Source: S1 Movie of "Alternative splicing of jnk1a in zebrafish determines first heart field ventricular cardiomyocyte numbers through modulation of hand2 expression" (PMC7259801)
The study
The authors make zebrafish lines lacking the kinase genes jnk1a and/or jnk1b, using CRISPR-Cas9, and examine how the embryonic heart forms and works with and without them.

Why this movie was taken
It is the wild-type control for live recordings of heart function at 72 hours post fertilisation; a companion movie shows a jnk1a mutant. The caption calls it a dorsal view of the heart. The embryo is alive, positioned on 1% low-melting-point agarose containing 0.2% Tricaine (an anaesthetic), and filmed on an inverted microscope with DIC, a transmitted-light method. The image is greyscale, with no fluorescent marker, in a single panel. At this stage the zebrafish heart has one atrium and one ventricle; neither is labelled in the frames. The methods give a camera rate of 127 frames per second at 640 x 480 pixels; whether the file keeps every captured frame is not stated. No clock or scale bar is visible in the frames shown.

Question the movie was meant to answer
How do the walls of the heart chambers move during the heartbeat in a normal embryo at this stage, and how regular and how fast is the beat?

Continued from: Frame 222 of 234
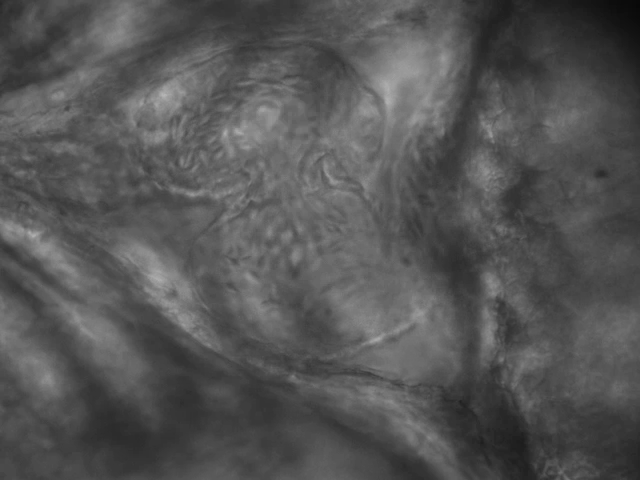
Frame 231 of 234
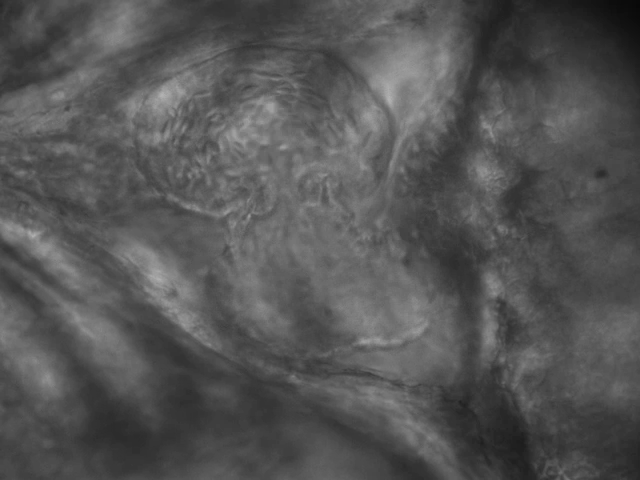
The atrium completes its third visible emptying and the ventricle approaches full diastolic volume. Atrial erythrocytes stream through the canal early and are mostly gone by mid-interval, with few replacing them. The walls keep shortening: the roof steepens, the shoulder beside the canal crumples into a beaded edge, and the far wall kinks only at the end. The ventricle's free side wall rounds outward and its base moves toward the atrium, while the blurred core resolves into separate cells, probably inflow slowing as filling ends. One cushion lip rounds into a loop and the other narrows to a prong, with a gap still between them.

This emptying looks more gradual than the previous one, and the kinked state comes about 89 frames after the last, not 71. Frames missing from earlier emptyings could explain this, so my estimate near 100 beats per minute was probably too high. An interval of 89 frames gives about 0.7 s, or 86 per minute, if none are missing here, although a longer beat cannot be excluded.

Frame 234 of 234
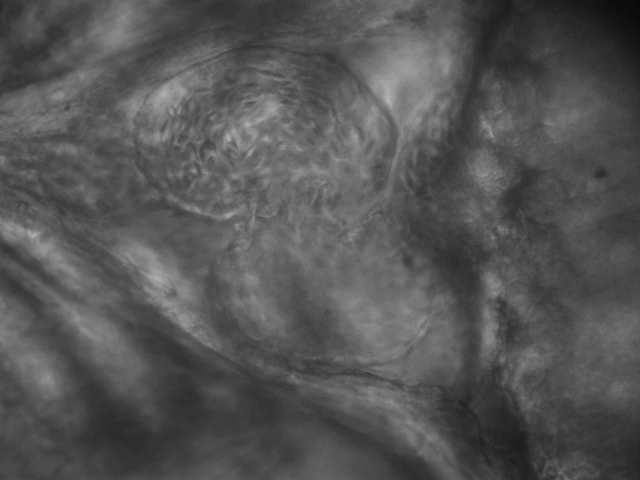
The atrium passes from systole into relaxation, starting its third refill as the recording ends. Its kinked far wall straightens within the first frame and then bows outward, while the crumpled shoulder beside the canal smooths and swells toward the ventricle. The lumen still holds almost no resolvable erythrocytes, so wall recoil again precedes visible filling. Falling calcium and elastic recoil are probably lowering atrial pressure and preparing the chamber to draw blood from the sinus venosus.

The ventricle stays full, with its free side wall only slightly farther out. Its core cells sharpen, so inflow is probably ending, and systole has not begun. In the probable outflow tract, blood that had been at rest starts to move again, as it did when it turned back toward the heart at this stage of the last two beats. The canal prong tilts and the cushion outlines soften, perhaps as forward flow falls, but closure is not shown.

The recording shows three atrial emptyings and three ventricular contractions, always alternating and similar in form. The order is thus consistent. Skipped frames can only shorten the counted cycles, so the longest spacing, about 89 frames, is the best guide: at 127 frames per second it means no more than about 85 beats per minute for that beat, with no firm test of regularity.

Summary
The heart is a two-chamber pump in which contractile cardiomyocytes move blood and endocardial cushions limit backflow. The recording contains three similar cycles. The atrium starts nearly empty beside a full ventricle. It refills from the side away from the ventricle, rapidly at first, by about frame 23. The ventricle contracts until about frame 50: its outflow-side margin moves in from about frame 9 and its free wall from about 16, while the cushion lip hooks at the canal. The atrium then contracts around frames 57–71, sending streaming erythrocytes into the relaxing ventricle.

The second ventricular contraction runs from about frames 85–130, followed by atrial emptying at 134–141; the third from about 156–205, followed by atrial emptying at 214–231. At frame 234 the atrium is relaxing, much as in frame 1. Blood in the vessel beyond the ventricle, probably the outflow tract, runs away from the heart in each ventricular systole, stops at about frames 47, 124 and 197, stays still while the atrium contracts, and then drifts back toward the heart before the next ejection. Electrical conduction and calcium release were not visible.

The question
The movie answers the wall-motion question clearly in this plane, but rate and regularity only partly. The ventricle's outflow-side margin moves in first, by about 4% of the chamber's width; the free side wall then moves in by roughly an eighth of that width, with the canal-side corner, while the far convex margin hardly shifts. The atrial far wall straightens and the roof slants inward, then the side wall follows and the chamber collapses (57–71, 134–141, 214–231). The chambers always alternate.

Frames 1 and 234 show nearly the same phase, three cycles apart, averaging about 78 recorded frames. However, abrupt steps, especially in the second atrial systole, show that frames are missing, so 98 beats per minute is too high. The longest cycle, 89–90 frames between emptied atria, still contains such steps; at 127 frames per second it lasted at least 0.7 s, or at most about 85 beats per minute. Irregularity cannot be judged, because skipped frames alone could explain spacings of 71 and 89. Elsewhere, wild-type embryos at this age beat about 171 times per minute at 27–28 °C (PMC13262856). Tricaine, a cooler stage or an unstated change in frame rate could explain the slower rate here.

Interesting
1. The cushion lip curls into a hook before the ventricular free wall clearly moves inward, but while the outflow-side margin is already moving (frames 82–98 and 155–170). Early pressure rise, local shortening or decelerating inflow might start closure. I am moderately sure of the order, less of the cause. High-speed light-sheet imaging of endocardial and myocardial reporters, with tracked blood cells, could time closure, contraction and any backflow.

2. Outflow blood turns back toward the heart after each atrial emptying (most clearly frames 70–82 and 140–150), while the ventricular free wall moves further out. The reversal is secure; return into the ventricle through an immature outflow valve is a guess. Labelled erythrocytes followed across the outflow valve would test it, and the same timing could be compared in the jnk1a mutant.

3. The atrium becomes almost clear of erythrocytes (frames 71, 142, 231), whereas the ventricle keeps many at end-systole (54, 130, 206). The chambers may differ in emptying efficiency, but one focal plane could mislead; confidence is moderate. Volumetric imaging could measure ejection fractions.

4. The atrial wall recoils before erythrocytes visibly refill the lumen (frames 71–82, 142–155 and 231–234), and its roof later domes into space vacated by the ventricle. Elastic recoil and ventricular base descent may both help filling. The sequence is fairly secure, the suction speculative. Calcium, wall-strain and inflow imaging, with ventricular contraction selectively blocked, could separate them.

